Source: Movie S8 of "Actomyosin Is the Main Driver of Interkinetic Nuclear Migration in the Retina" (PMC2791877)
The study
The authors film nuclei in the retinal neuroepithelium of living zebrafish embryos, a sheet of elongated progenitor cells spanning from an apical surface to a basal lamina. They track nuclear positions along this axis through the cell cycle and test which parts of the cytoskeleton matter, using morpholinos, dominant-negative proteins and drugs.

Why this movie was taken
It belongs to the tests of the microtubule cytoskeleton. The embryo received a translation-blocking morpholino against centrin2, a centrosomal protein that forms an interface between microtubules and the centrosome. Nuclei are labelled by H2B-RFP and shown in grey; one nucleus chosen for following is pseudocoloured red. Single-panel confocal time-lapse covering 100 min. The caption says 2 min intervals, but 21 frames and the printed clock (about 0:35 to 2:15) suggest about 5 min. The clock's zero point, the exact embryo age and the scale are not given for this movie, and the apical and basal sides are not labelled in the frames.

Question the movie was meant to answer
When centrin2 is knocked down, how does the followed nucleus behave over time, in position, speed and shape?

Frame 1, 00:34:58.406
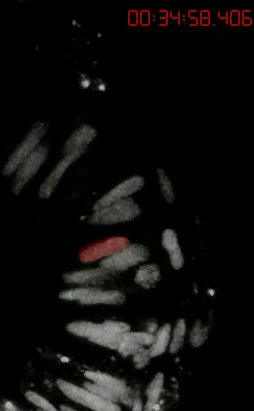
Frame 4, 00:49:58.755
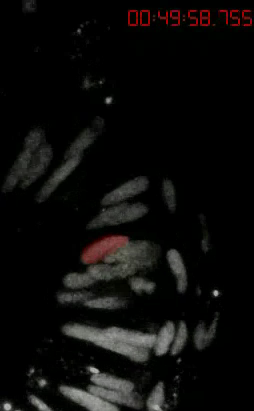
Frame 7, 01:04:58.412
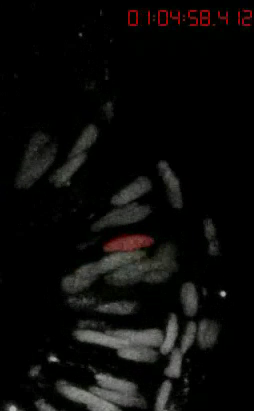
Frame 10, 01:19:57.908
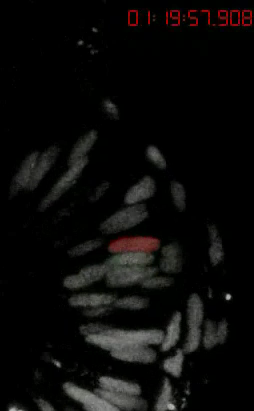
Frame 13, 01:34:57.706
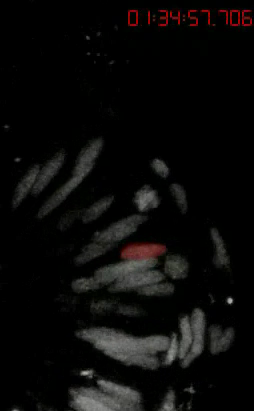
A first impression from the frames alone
A nucleus outside the neuroepithelium travels tangentially faster than the followed nucleus moves apically. Seen: a smooth, bright rod lying along the outer margin stays put for about 10 min. It then glides along the margin and meets the transverse stack by about 1:10-1:15. It covers roughly one and a half of its own lengths, about one length of that between 0:45 and 1:00, while the outside speck hardly shifts in that direction. By eye this beats both the followed nucleus's first step and its final run. It stays elongated along its path with uncondensed chromatin. The notes treated these nuclei as static or as focal changes. Known from other work: retinal pigment epithelium flattens and spreads over the retina during optic cup formation, and periocular mesenchyme or neural crest cells crawl around the eye. Inference: this may be one of those cells, moving in bursts over the apical side. If so, the morpholino, if effective in this cell, did not stop whole-cell migration or fast nuclear transport there. A nucleus sliding inside a stationary flat cell is also possible.

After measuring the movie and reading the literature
A nucleus outside the retina glides along it
In one zebrafish embryo given a centrin2 knockdown reagent, one nucleus just outside the retina slid along its outer surface by more than its own length in half an hour, about twice as fast as the nucleus the authors followed; it is most likely an ordinary crawling cell of the tissue around the eye.

What could not be tested comes first: no membrane label, lineage marker or z-stack exists in this file, so whose nucleus this is, whether the whole cell moves, and whether centrin2 is lost in it are unknown. Everything rests on one nucleus in one embryo.

The first reader was right about the motion. A smooth, elongated nucleus lies just outside the apical line that the authors drew in Fig. 4E, about 22-27 px beyond the plane where the followed cell later divides. It hardly moves for two intervals, then glides along the outer face of the retina. Corrected for drift, it covers 40.7 px in 15 min and 49 px over frames 1-7, 1.3 of its own lengths, then slows as it meets a stack of transverse nuclei. The followed nucleus manages about 20-22 px in its best 15 min.

This is not drift: the outside speck moves under 2 px in that direction. It is not the whole layer: three neighbouring groups of outer nuclei stay roughly level during the burst, although one wavers and the stack sinks later. A relay of nuclei through the focal plane is unlikely, since each step is shorter than the nucleus and outlines overlap. But it loses about 46% of its summed signal, more than its surroundings, so part of its path is probably in depth. By the figure's scale bar, possibly clipped, the speed is near 0.5 um/min, peaking near 1.

I favour periocular mesenchyme (about 55%). The destination is several nuclei deep, unlike a single flat pigment layer, and the nucleus moves alone, in a pause-burst-slow pattern. Periocular cells at 24-48 hpf migrate individually with frequent pauses, and neural crest already covers this side of the eye by 24.5 hpf. Against it, their reported mean speeds are several times lower; retinal pigment cells, the main rival, move at about 0.45 um/min at earlier stages. A nucleus sliding inside a stationary cell stays possible.

In the two other movies where outer nuclei can be judged, most move little (median 0.12-0.14 of a length per step). No verified equivalent was found, but the longest links were not checked by eye.

Fig. 4E shows the displaced nucleus, yet the passages searched and the supplement text do not mention it; Fig. 3 was not opened. The idea that centrin2 loss spares migration here is weak: there is no matched control, and the paper already reports nearly normal nuclear movement without stable microtubules. The finding is real but most likely ordinary cell migration around the eye.

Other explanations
RPE cell or its nucleus shifting during RPE spreading, about 25%. For: location right against the apical side, flat shape, and RPE-cell speeds of about 0.45-0.48 um/min at 12.5-24 hpf (PMC7044464), which match this speed better than the periocular means. Against: other outer nuclei stay nearly still, RPE already wraps the retina by 24 hpf (PMC8530511), and the destination is multilayered.
Nucleus sliding inside a stationary flat cell of another type, about 10%. Cannot be excluded without a membrane label.
Macrophage or other blood-derived cell, about 5%. Possible for a fast outer cell; the nuclear shape does not decide it.
Different nuclei entering and leaving focus in turn, about 4%. Against: steps shorter than the nucleus, overlapping outlines, continuous kymograph. For: the 46% signal loss.
Whole-layer shift or stage drift, about 1%. Neighbours and speck stay level in that direction.

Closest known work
Nearest, opened (passages): PMC7266958, periocular mesenchyme tracked at 24-48 hpf, individual and often pausing, 0.05-0.12 um/min on average. Same: stage and stop-go behaviour. Differs: anterior segment, lineage reporters, lower long-term means.
PMC7044464 (opened, passages): neural crest migrates around the eye and surrounds the RPE side by 24.5 hpf; RPE and retinal cells average about 0.45-0.53 um/min in 3D. Same: movement along the cup's outer side at similar speed. Differs: earlier stage, no centrin2 knockdown.
PMC8116109 (opened, passages): RPE progenitors at about 22-27 um/h at 16-18 hpf. Differs: earlier rim-directed spreading.
PMC8530511 (opened, passages): RPE flattens and wraps the retina by 24 hpf and needs microtubules to flatten. Differs: tissue spreading, not one moving nucleus.
PMC5826230 and PMC8651297: abstracts only.
Left as new: only that one such burst is seen in a centrin2-morpholino embryo.

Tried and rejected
Stage or tissue drift (speck and global registration), whole outer-layer motion (kymograph) and sequential focal replacement (overlapping outlines) were tested and rejected, the last with a small remainder. Nearest-neighbour tracking of neighbours lost identity once nuclei merged or dimmed (a check lists), so the kymograph was used. The automatic comparison gives a few long links in mmc10, mmc17 and the main movie that look like swaps; they were not checked one by one and are neither repeats nor proof of absence. Target centroids from frame 8 on merge with the stack, so only the trailing edge is used there. The irregular nucleus of frames 19-21 may have moved or come into focus; it was not tracked and is not counted.

